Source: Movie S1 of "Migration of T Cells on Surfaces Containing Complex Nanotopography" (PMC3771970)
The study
The authors make polymer surfaces carrying nanoscale zigzag ridges and grooves (350 nm ridges, 700 nm grooves, 300 nm high), coat them with the integrin ligand ICAM-1, and film how mouse T cells (activated CD4+ DO11.10 T cell blasts) move on them. They vary the side length and turning angle of the zigzags, and in other experiments inhibit Arp2/3.

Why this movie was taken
It is a representative example of a T cell, with no inhibitor mentioned, near a line of zigzag turning points. Side length is 60 µm and turning angle 45°. Single-panel differential interference contrast (DIC) movie, 40x objective, no fluorescence shown. In DIC, areas whose grooves run in different directions have different grey levels, so the line of turning points (the "interface") appears as a boundary between a darker and a lighter area. Frames are 15 s apart; the printed clock (min:sec) runs from 00:00 to 02:15. Scale bar 20 µm.

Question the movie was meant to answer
How does a T cell behave, in position, direction and shape, when it meets the boundary where the groove direction changes?

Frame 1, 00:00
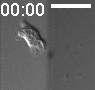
A crawling T cell blast is polarized on an ICAM-1-coated ridged surface, with its front end almost at the line where the grooves turn. In T cells generally, LFA-1 binds ICAM-1 and couples the substrate to cortical actin. Arp2/3-branched actin pushes out a thin lamellipodium at the front, while myosin II contracts the rear and retracts the uropod, giving fast amoeboid movement; human T lymphoblasts on ICAM-1 average roughly 13–17 µm/min (PMC2994845). Ridges can bias where adhesion and actin assembly are favoured, so the cell tends to follow the grooves. At one ridge per 1.05 µm, this cell, about 8–9 µm wide, straddles roughly eight ridges, so its front averages over many of them. The turning line tests whether the cell crosses and reorients, runs along the line, or turns back.

The cell now lies wholly or almost wholly on the lighter side, about 18–19 µm long and oblique to the interface, probably along the local grooves, though these are not resolved. Its end near the interface spreads into thin, low-relief lobes, as a lamellipodium would; the far end carries knobby projections, consistent with a uropod. That polarity suggests the cell is heading toward the interface, but one frame cannot prove direction.

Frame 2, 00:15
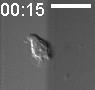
The T cell is crawling toward the turning line, with its rear catching up faster than its front advances. This confirms the polarity inferred earlier: the low-relief end leads, moving about 5 µm in 15 s, while the farthest rear tip moves in by about 7–8 µm. The cell shortens to roughly 15–17 µm, and its two rear projections give way to a single blunt taper. Myosin II contraction and release of LFA-1 from ICAM-1 at the uropod probably drive this retraction, while actin polymerization extends the front.

The body moves about 6–7 µm, equivalent to roughly 25 µm/min, a fast burst for a T cell on ICAM-1, along a course about 55° away from the perpendicular to the line.

The leading flank now reaches the line and overlaps it by perhaps 1–2 µm, though DIC shadowing and a fixed dark mark on the surface at this spot blur the exact edge. Most of the cell remains on the original side, and a faint, thin fringe ahead still points along the old side. The cell has contacted the interface but its body has not crossed it.

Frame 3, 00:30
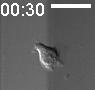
The T cell is now crossing the turning line, with its front on the new groove direction while its tapered rear still rests on the old one. The lobe beyond the line is thin and reaches about 8 µm past it. A second low-relief lobe protrudes close to the line, leaving the front forked. Arp2/3-driven actin growth, held by fresh LFA-1–ICAM-1 contacts, probably extends both lobes. The fork could mean the front is sampling two groove directions, but T cell lamellipodia also split on uniform surfaces.

The body moves about 6 µm, so the cell has not obviously paused at the line. The farthest front tip gains roughly 7 µm and the rear about 5 µm, lengthening the cell to about 18 µm and reversing the earlier shortening. The cell's overall course remains oblique, much as before. The front has therefore crossed without a clear whole-cell turn, perhaps because the body and rear keep their established polarity while the front meets new ridges.

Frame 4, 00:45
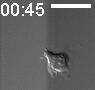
The T cell has carried most of its body across the turning line, leaving only its tapered rear at or about 3 µm behind it. The body and rear each advance about 5–6 µm, or 20–23 µm/min, so the change of groove direction has not stalled the motor cycle. The cell becomes stubbier, about 15–16 µm long and up to 12–14 µm across its middle. Rear contraction and release of LFA-1 contacts are therefore at least keeping pace with protrusion, probably because protrusion now spreads sideways rather than straight ahead.

The earlier fork gives way to a broader, ragged front: several thin, finger-like processes extend roughly along the line, while a thin, rounded skirt swells from the flank facing away from it. This suggests that actin assembly is spread over a wide arc rather than committed to one new heading. The fingers could follow ridges, but they could equally be ordinary lamellipodial folds or fine protrusions.

The body's path remains oblique, though it has eased to about 37° from the perpendicular, with no decisive turn yet. Crossing therefore precedes any clear reorientation, consistent with persistent polarity carrying the cell over the line.

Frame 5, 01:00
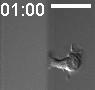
The T cell has completed the crossing and begun to turn: its rear now sits just beyond the line, and the body's long axis has swung from oblique to nearly perpendicular to the interface. The bulky front of the body moves about 7 µm directly away from the line while the rear advances only about 4 µm, drawing the cell into a broad head with a narrower trailing rear, about 16–17 µm long.

Protrusion has been redistributed. The fingers on the old-heading flank have gone, leaving one short nub that reaches toward a small speck lying on the surface since before the cell arrived, while a new thin sheet edged by a sharp spike spreads from the opposite side of the head. Actin assembly has probably shifted toward that side, with unsupported protrusions retracting as myosin II reshapes the body. This would fit guidance by the new ridges, but the grooves are unresolved and spontaneous turning remains possible. The flank that swelled at 00:45 now looks like the precursor of the new front.

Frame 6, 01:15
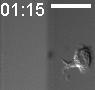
The T cell continues its turn on the new grooves, its head moving about 5 µm and veering toward the flank that put out the thin sheet at 01:00. That sheet and its spike are gone, and the head's far edge has advanced past where they stood. This supports the idea that protrusion had shifted to that side. The heading now tilts roughly 10–20° past perpendicular, away from the old course, as expected if the new ridges guide the cell, though one interval cannot exclude a spontaneous swerve.

The rear has narrowed to a thin tail with a forked tip, now about 7 µm beyond the line. Myosin II is probably squeezing cytoplasm forward into the head, now broadened to about 12 µm across its path, while residual LFA-1–ICAM-1 contacts hold the tail tips. The lower prong of the fork ends at a faint spot that was not on the surface before the cell came, so it may be an adhesion site or a bit of membrane being drawn out. The larger speck beside it was there before the cell and is not a piece of it.

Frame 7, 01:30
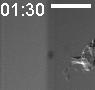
The T cell is pulling in its tail and keeps its new heading. The farthest tail tip moves in about 5 µm, to roughly 12 µm beyond the line, while the tail-body junction shifts only about 3 µm. The splayed fork collapses into a short, blunt stub, as expected if LFA-1–ICAM-1 contacts at the tips have let go and myosin II is contracting the rear. The faint spot where the lower prong ended is now left behind, beside the speck that was on the surface from the start, so the tail may have shed one small membrane remnant there.

The junction moves roughly 30° past perpendicular, away from the old course. If 45° is the change in direction across a symmetric zigzag, the new grooves would lie about 22° past it, so the persistent heading strengthens the case for guidance by ridges without proving it. A new spike marks the turning-side flank, suggesting that protrusion continues there. The leading edge has left the field, so front speed and full length can no longer be measured.

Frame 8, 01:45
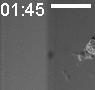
The T cell is drawing its rear into the body and carrying the bulk further from its old course. Myosin II contraction has probably emptied the thick tail stub: only a thin thread remains, its faint tip about 13 µm beyond the line, with a short crossbar near its base. The tip has not stayed put. It is hardly farther from the line, but it has shifted about 3.5–4 µm, largely along the line, so the tail is following the swing of the body rather than being held at one anchored point. The visible body now has a rounded, granular rear, consistent with organelle-rich cytoplasm packed forward.

The visible lower flank shifts about 6 µm along the line but only 1–2 µm away from it. That is steeper than the roughly 22° I suggested at 01:30, so either the groove geometry I assumed is wrong, the rear is swinging sideways, or the cell is not following the ridges closely. With the front out of field, I can't choose.

The faint spot left by the tail stays in place as the cell leaves, supporting a shed membrane remnant.

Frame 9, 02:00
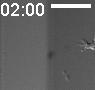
The T cell is pulling its thinned rear along after the body, and the thread and crossbar of 01:45 are gone. In their place is a compact tuft of short, splayed processes, with the rearmost tip about 15–17 µm beyond the line. If this tuft is the same tail drawn in, its end moved roughly 6 µm, somewhat more than the 3.5–4 µm of the previous interval. The rear therefore speeds up modestly, which fits LFA-1–ICAM-1 contacts giving way as myosin II pulls, but it shows no clear halt and release. The splayed tips are probably retraction fibres.

The rear moved about 5 µm along the line and 2–4 µm away from it, so it too is leaving the old course. A retracting tail also shortens toward the body, so one interval of this path is a poor measure of groove direction. Most of the granular body is now out of field, so the final heading remains unresolved.

The faint remnant the tail left has not moved, which supports its being detached from the cell.

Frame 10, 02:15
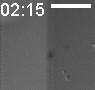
The T cell finishes clearing its rear from this part of the new groove region. The splayed processes of 02:00 are no longer in view, leaving one small tapered point about 21–22 µm beyond the line. The rearmost tip has moved roughly 5–6 µm, a little over 20 µm/min, which is close to the cell's earlier pace. The fine rear processes have probably been resorbed or pulled along as their LFA-1–ICAM-1 contacts released under myosin II tension, though some may simply have left the field with the body.

This time the tip moves almost straight away from the line, unlike the oblique shift before it. Over the whole minute since 01:15, the rear's net path runs about 30° past perpendicular, on the opposite side from the approach. This shows that the turn lasted, although a shortening tail and unresolved grooves leave the final heading uncertain. The faint spot left by the tail stays in place, further supporting a detached remnant.

Overall, the cell crossed without an obvious stall, then turned and reshaped on the far side. That order fits persistent polarity followed by ridge-biased protrusion, but one cell cannot rule out a spontaneous turn.

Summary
The crawling T cell couples protrusion, adhesion and rear contraction. Known T cell mechanisms suggest that Arp2/3-driven actin extends the front, LFA-1 binds ICAM-1, and myosin II retracts the uropod. At 00:00 the polarized cell lay oblique to the turning line, with its thin front beside it. It reached the line by 00:15, extended a forked front across by 00:30, and carried most of its body over by 00:45 as it became shorter and broader, moving at about 20–26 µm/min throughout. By 01:00 it was wholly across and turning. By 01:15 it had a broad head and a thin, forked tail, and was veering away from its old course. From 01:30 the front was out of field. The tail collapsed to a stub, thinned to a thread at 01:45, was a tuft at 02:00, and only a small point remained in view by 02:15. Its tip moved in every interval.

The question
This movie answers partly. The cell crossed the boundary without stopping, following it or turning back (00:15 to 01:00). Its body headed about 55° from the perpendicular on approach, eased to about 37° by 00:45, and swung to nearly perpendicular only at 01:00, once the body was across. By 01:15 it moved about 10° past perpendicular, and its rear then followed a net path about 30° past it. Its shape went from elongated, to fork-fronted (00:30), to broad (00:45), to broad-headed with a trailing tail (01:15). The total swing, about 65° for the body and perhaps 80° by the rear's path, exceeds a simple 45° deflection. In the companion movie of a cell treated with the Arp2/3 inhibitor CK-636, the front repeatedly probed past the line but the rear stayed on the original side for 8 minutes; here the rear cleared it within a minute. That fits a need for lamellipodial protrusion, but it compares single cells. Grooves are unresolved and the front leaves the field, so ridge guidance remains likely but unproven.

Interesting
The front crossed by 00:30, but the body turned sharply about 30 s later, after a flank swelled at 00:45. The new heading may be chosen by competition between protrusions, or by contraction on one side: on steep ramps, myosin light chain gathered on one side of T cells and turning to that side followed within 25 s in 30 of 40 cases (PMC5599526). Moderately sure of the delay, unsure of the cause. Track F-actin and myosin light chain in many cells, comparing zigzag, straight-groove and flat surfaces, with and without Arp2/3 inhibition.

The tail tip moved about 3.5–4 µm between 01:30 and 01:45, mostly along the line, then about 6 µm by 02:00. The rear may drag slightly on lingering LFA-1 contacts and swing with the body, but it is not clearly anchored. Low confidence in the speed change, because the tail changes shape and its tip is faint. Film faster with labelled LFA-1, vary ICAM-1 density and inhibit myosin II.

One faint spot first appears where the tail's lower prong ended at 01:15 and stays afterwards; the speck beside it was on the surface before the cell came. The new spot could be membrane left by a torn retraction fibre, or displaced debris. T cells with blocked calpain shed LFA-1 clusters behind them (PMC2994845), but nothing here reports LFA-1. Low confidence. Label membrane and LFA-1 before filming, then examine the trail by electron microscopy.

